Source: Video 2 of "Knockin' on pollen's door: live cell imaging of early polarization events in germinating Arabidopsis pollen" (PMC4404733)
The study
The authors germinate Arabidopsis thaliana (Col-0) pollen in vitro on a thin gel medium under a cover slip and film fluorescent marker lines to study pollen activation, germination and pollen tube growth.

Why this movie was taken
It is a close view of one marker, ARO1-GFP, at the tip of a growing pollen tube. ARO1 (Armadillo Repeat Only 1) is a protein already known to be needed for polar pollen tube growth; here it is fused to GFP and driven by its own promoter. Single panel, spinning disc confocal, GFP channel only. Colours are false and show signal intensity, low to high: blue, yellow, red, white. The printed clock shows minutes and seconds, from 00:00 to 03:44. The frame interval is not stated; about 0.8 s is estimated from the distinct frames. Whether frames are single planes or projections is not stated for this movie. No drug treatment is mentioned. Scale bar 5 µm.

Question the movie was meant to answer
Where is ARO1-GFP located in the tip region of a growing pollen tube, and how does its signal move over time, if at all?

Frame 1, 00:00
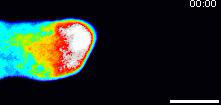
A pollen tube is a single cell that extends only at its apex. The vegetative cell supplies the cytoplasm, and actin-driven streaming carries secretory vesicles forward, in angiosperm tubes typically along the cortex and back through the centre. Vesicles fuse at the dome and add membrane and soft pectin wall, which turgor stretches, while ROP GTPases, calcium and fine actin keep secretion focused. From other work, ARO1 belongs to this polarity machinery: without it, tubes lose polar growth and actin organisation. The movie asks whether ARO1-GFP holds a fixed position at the tip or moves as the tube grows.

At the start the cell is already strongly polarised. ARO1-GFP fills the last 4 µm or so of a tube about 6 µm wide and falls off steeply into the shank, where a weaker wedge trails back along the middle. That shape resembles the vesicle-rich apical zone and its rearward flow, so ARO1 may be partly vesicle-associated, though cytosolic protein in an organelle-poor tip could look similar. The strongest signal lies inside the dome rather than as a thin membrane line, but saturation could mask a membrane pool. The maximum sits off-axis, beneath the shoulder that protrudes furthest, while the opposite flank is flattened. Possibly growth is biased toward that shoulder; one frame cannot show whether the tube is elongating.

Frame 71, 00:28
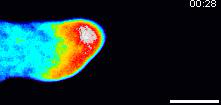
The tube is elongating, and the shoulder does most of the work: it advances steadily by about 0.9 µm in 28 s (roughly 2 µm/min). The opposite flank gains no ground until about 00:15 and then starts to creep outward, far enough behind that the dome becomes more oblique. This supports the earlier guess of biased growth, so secretion and wall yielding are probably concentrated at that shoulder, with the flank only beginning to yield.

ARO1-GFP travels with the advancing dome but rearranges inside it. By 00:09–00:14 the broad cap has become a band running from the shoulder along the slanting flank. By 00:19 the flank arm has weakened, with a fainter patch trailing behind it, and a compact maximum remains beneath the shoulder. The central wedge also fades, so less ARO1 now extends into the shank. Changing delivery and rearward streaming of an ARO1-carrying pool could produce this. Bleaching may explain some overall dimming, but not the band's appearance. The maximum's persistence at the growing shoulder fits a polarity role, without showing that ARO1 steers growth.

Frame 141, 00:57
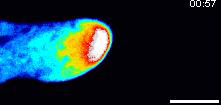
The tube keeps elongating, but its growth zone is broadening from the shoulder onto the flank that had been flattened. The foremost point advances about 0.7 µm in 29 s (roughly 1.4 µm/min, somewhat slower than before), while the slanting flank moves outward throughout the interval. By its end the flank, at about 2 µm/min, is outpacing the foremost point, and the dome is rounder. Secretion and wall yielding have therefore probably spread or shifted toward that side, a gradual correction of growth direction.

ARO1-GFP rearranges within seconds: its maximum spreads onto the flank by 00:33, regathers under the shoulder by 00:38, then leans toward the flank again from about 00:42, and by 00:57 forms a dense crescent hugging the apex. The flank was already advancing during that first excursion, so the pool follows or accompanies its growth as plausibly as it leads it. From 00:33 to 00:38 a pulse of ARO1 also runs rearward along the middle of the shank at roughly 1.5 µm/s, as central return streaming would carry it. Meanwhile the cap shortens and the shank dims overall. Bleaching could dim the shank but not brighten the apex, so ARO1 probably concentrates forward through delivery or retention with apical vesicles. Saturation still hides whether any sits in the plasma membrane.

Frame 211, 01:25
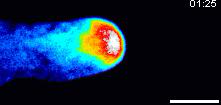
The tube turns here and then surges. From 00:57 to 01:06 the old foremost point gains only about 0.1 µm, but the cell has not paused: the once-flattened flank advances at about 2.5 µm/min, so growth has moved to that side. From about 01:05 the leading point shifts toward the tube axis, and growth accelerates, covering roughly 1 µm from 01:11 to 01:25 (about 4 µm/min) and leaving a rounder dome. Secretion and wall yielding have probably been redirected before being stepped up.

ARO1-GFP has leaned toward that flank since before the leading point moves, which strengthens their association but does not prove cause. Its densest pool enlarges until about 01:08, then shrinks and becomes patchy as growth accelerates. Vesicles may have accumulated while growth was slow and been consumed by secretion during the surge; in oscillating lily tubes, secretion rises before growth rate does (PMC5371762). Spreading into a larger dome, bleaching or focus drift could also contribute.

ARO1-GFP also streams out of the cap. From 00:58 the cap's rear draws out into a wedge, and by 01:03 a bright strand runs down the middle of the shank, its material moving back at about 1.3 µm/s. This is the central return flow expected of angiosperm tubes. A central wedge still trails at 01:25.

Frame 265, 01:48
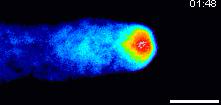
The cell has entered a fast growth phase. Its apex advances about 3.2 µm in 23 s, speeding up from roughly 6 µm/min to about 9 µm/min from 01:29 on. Growth now runs almost straight along the axis, so the turn has largely ended. The new tube is also narrower, just under 5 µm across, leaving the wider dome of the slow phase behind as a slight swelling. A smaller yielding area driven by turgor and focused secretion would produce this, although focus drift could exaggerate the narrowing.

ARO1-GFP keeps pace as an apical cap, but its densest pool recovers at 01:29 while growth is still accelerating, shrinks through 01:36 and nearly vanishes by 01:40. The pool therefore does not simply fall as speed rises, though the later loss fits vesicles fusing faster than they arrive. Dilution and bleaching may also contribute. The pool that remains is a central focus just behind the apex. A weaker ARO1 patch stays in the shank as the tip moves away, probably left behind or carried back by streaming.

Along one flank, a dark gap in ARO1, probably an organelle or small vacuole, drifts tipward by nearly 3 µm between about 01:25 and 01:39 (roughly 0.2 µm/s). Forward movement at the side, with ARO1 trailing back nearer the middle, is what reverse-fountain streaming predicts.

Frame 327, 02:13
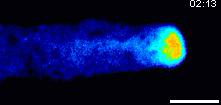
The tube keeps elongating rapidly, but more slowly than before: its apex gains about 3.0 µm in 25 s (roughly 7 µm/min). The new tube narrows further, to about 4.3 µm. The apex becomes oblique toward one side around 02:04, then rounds by 02:13, probably a brief sideways shift of the yielding zone.

ARO1-GFP loses its bright core by 01:52, when a stream extends from the cap's rear into the shank. The dense pool flattens into a crosswise plate behind the apex, is weakest at 02:00 with small patches trailing it, then partly recovers. Export by rearward streaming may therefore deplete the cap as well as secretion; bleaching may add to the overall dimming.

By 02:13 a narrow central ARO1 strand trails through the shank, as reverse-fountain flow would predict. Without the near-saturated core, the peak still lies inside the dome and no bright rim appears, so a dominant plasma-membrane pool is unlikely, though blur could hide a thin one.

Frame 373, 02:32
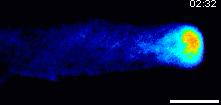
The tube keeps elongating nearly straight but slows again, its apex gaining about 1.8 µm in 19 s (just under 6 µm/min). The dome becomes slightly wider than the neck behind it, possibly because the yielding area broadens again as growth slows.

ARO1-GFP rebuilds its dense apical pool by 02:19, something bleaching cannot produce, so supply or retention probably outpaces loss for a few seconds. The pool remains large to about 02:28, then shrinks by 02:32. Its maximum leans toward one flank at 02:26 and the opposite flank by 02:32 without a matching turn, weakening the idea that each asymmetry steers growth.

Export now looks intermittent: by 02:22 a fainter ARO1 stream is partly separated from the cap, and a patch, if the same one, moves back about 1.2 µm between 02:26 and 02:28 (roughly 0.4 µm/s). That supports rearward streaming rather than material merely left behind. The patch has dispersed or left focus by 02:32, while a new central wedge extends from the cap.

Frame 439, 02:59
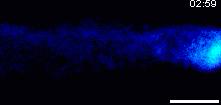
The tube keeps growing at just over 5 µm/min, close to its previous pace, and its apex reaches the edge of the field around 02:50. The dome becomes oblique around 02:41–02:45 and leans slightly toward the flank opposite the ARO1 maximum seen at 02:32. This further weakens the idea that each ARO1 asymmetry predicts the direction of growth.

ARO1-GFP loses its dense core without a matching change in speed: the pool flattens into a crosswise plate around 02:33, shrinks by 02:41 and is almost gone by 02:45. Its size therefore does not simply track growth rate. Supply may lag behind secretion and rearward export, but bleaching or focus drift probably contributes, because the shank dims too. At 02:50 the remaining pool lies close against the apex, still without a distinct membrane rim. A small central focus briefly returns around 02:52, so delivery to the apex has probably not stopped.

Small dark gaps in the shank and, at 02:50, just behind the cap are probably organelles or vacuoles excluding ARO1, consistent with a diffuse cytosolic fraction. By 02:59 the apex is outside view, so further loss or recovery there cannot be judged.

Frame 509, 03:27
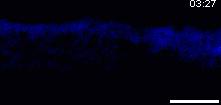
The growing apex is now out of view, so these frames show the back of the apical zone and the shank, and growth rate can no longer be measured. A dense ARO1-GFP pool is still visible at 03:04 but fades sharply by 03:08. At the last measured pace the tip would advance only about 0.4 µm in that time, so exit alone probably does not explain the loss. Dispersal, rapid forward movement or a focus shift could. What remains is a broad, weaker wedge of ARO1 behind the unseen apex, with a brighter patch inside it at 03:18, and it is still there at 03:25.

The shank behind it is nearly empty at 03:13–03:18. From about 03:20 ARO1-GFP reappears along one flank, and by 03:26 the strip has extended rearward by roughly 8–10 µm, at about 1.5 µm/s. Bleaching cannot produce that. Cytoplasm carrying ARO1 has probably streamed back from the apical zone along this side, perhaps squeezed past a vacuole or organelles, since the opposite side stays almost empty, although the imaged plane may have moved. The return stream is here lateral rather than central, so the path of rearward flow can shift, or the imaged plane cuts it differently.

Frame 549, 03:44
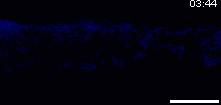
The shank cytoplasm keeps shifting, and the lateral ARO1-GFP strip proves temporary. Its tipward part, which slants toward the tube axis, thins and breaks up from about 03:36, while the part farther back stays along the same flank until about 03:43. Rounded gaps up to about 1 µm across interrupt the tipward part at 03:38 and 03:41, probably organelles or small vacuoles displacing ARO1-containing cytoplasm. A thin line along the flank at 03:41 could be squeezed cortical cytoplasm or membrane-associated protein; it is too faint and brief to tell. By 03:44 only weak patches remain across the tube, with a slightly stronger one farther back. Redistribution, bleaching and focus drift could all contribute to this loss.

If the unseen tip kept its last measured pace, this region now starts roughly 4–5 µm behind it. Overall, the movie shows ARO1-GFP concentrated inside the apical dome and travelling with it, its dense pool rebuilding and dispersing within seconds, with less in the shank and pulses of it streaming rearward. It does not establish whether ARO1 rides on vesicles or directs growth.

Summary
A pollen tube is one cell that extends only at its apex, where secretion adds membrane and soft wall that turgor stretches. ARO1 is required for this polarity. At first the tube grew slowly (about 1.4–2 µm/min), mainly at one shoulder. From about 00:15 the lagging flank also crept outward, and by 00:57–01:06 it was growing at about 2.5 µm/min while the old foremost point almost stopped. This was a turn, not a pause. Speed then rose to about 9 µm/min by 01:29–01:48 as growth straightened and the tube narrowed. It slowed to just over 5 µm/min before the apex left view around 02:50.

ARO1-GFP travelled with the dome. Its dense pool gathered into a crescent at 00:57, enlarged until about 01:08, shrank during the surge, recovered at 01:29, nearly vanished by 01:40, and rebuilt at 02:19. Pulses of weaker ARO1 ran rearward down the middle of the shank (00:33–00:38, 00:58–01:05, 02:26–02:28) and later along one flank (03:20–03:26). Delivery, secretion and rearward streaming probably reshape the pool, while overall dimming probably includes bleaching.

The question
The movie answers location fairly clearly and movement partly. ARO1-GFP concentrates inside the apical dome, with much less in the shank (00:00, 00:57, 02:13). It moves forward with the tip but is not fixed within it: the dense pool shifts sideways, disperses and rebuilds within seconds (00:33–00:57, 01:29–01:40, 02:13–02:28). Fainter material repeatedly moves rearward, most clearly at 00:58–01:05.

No distinct membrane rim appears, even without saturation at 02:13, although a thin one could be hidden by blur. The authors' companion movie reads ARO1-GFP intensity as vesicle accumulation; this movie alone cannot show whether ARO1 rides on vesicles or is cytosolic, or whether it steers growth. After about 02:50 the apex itself cannot be assessed.

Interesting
First, the tube narrowed from about 6 to 4.3 µm as it accelerated and stayed narrow as it slowed. The yielding zone may have contracted. I am confident of the acceleration and moderately confident of the narrowing, because dimming or focus drift could shrink the visible edge. Z-stacks with wall and membrane dyes would test it.

Second, the dense ARO1 pool pulsed without consistently tracking growth speed. It leaned toward the growing flank for about 25 s before the leading point swung that way at 01:05, but later asymmetries (02:26–02:32) had no matching turn. Delivery and consumption may be imbalanced. I am confident that it fluctuates, much less so of the cause. Imaging ARO1 with a vesicle marker and a free fluorescent protein, plus FRAP, would separate vesicle traffic from cytosolic redistribution.

Third, ARO1 leaves the cap in rearward pulses, at about 1.3–1.6 µm/s in the slow phase and roughly 0.4 µm/s at 02:26–02:28, while a dark gap at the flank drifted tipward at 01:25–01:39. Both fit reverse-fountain streaming. I am fairly confident of the rearward movement and less so of the tipward drift, which rests on faint gaps. Photoactivating apical ARO1, with and without low-dose latrunculin, would test the link to actin-driven flow.

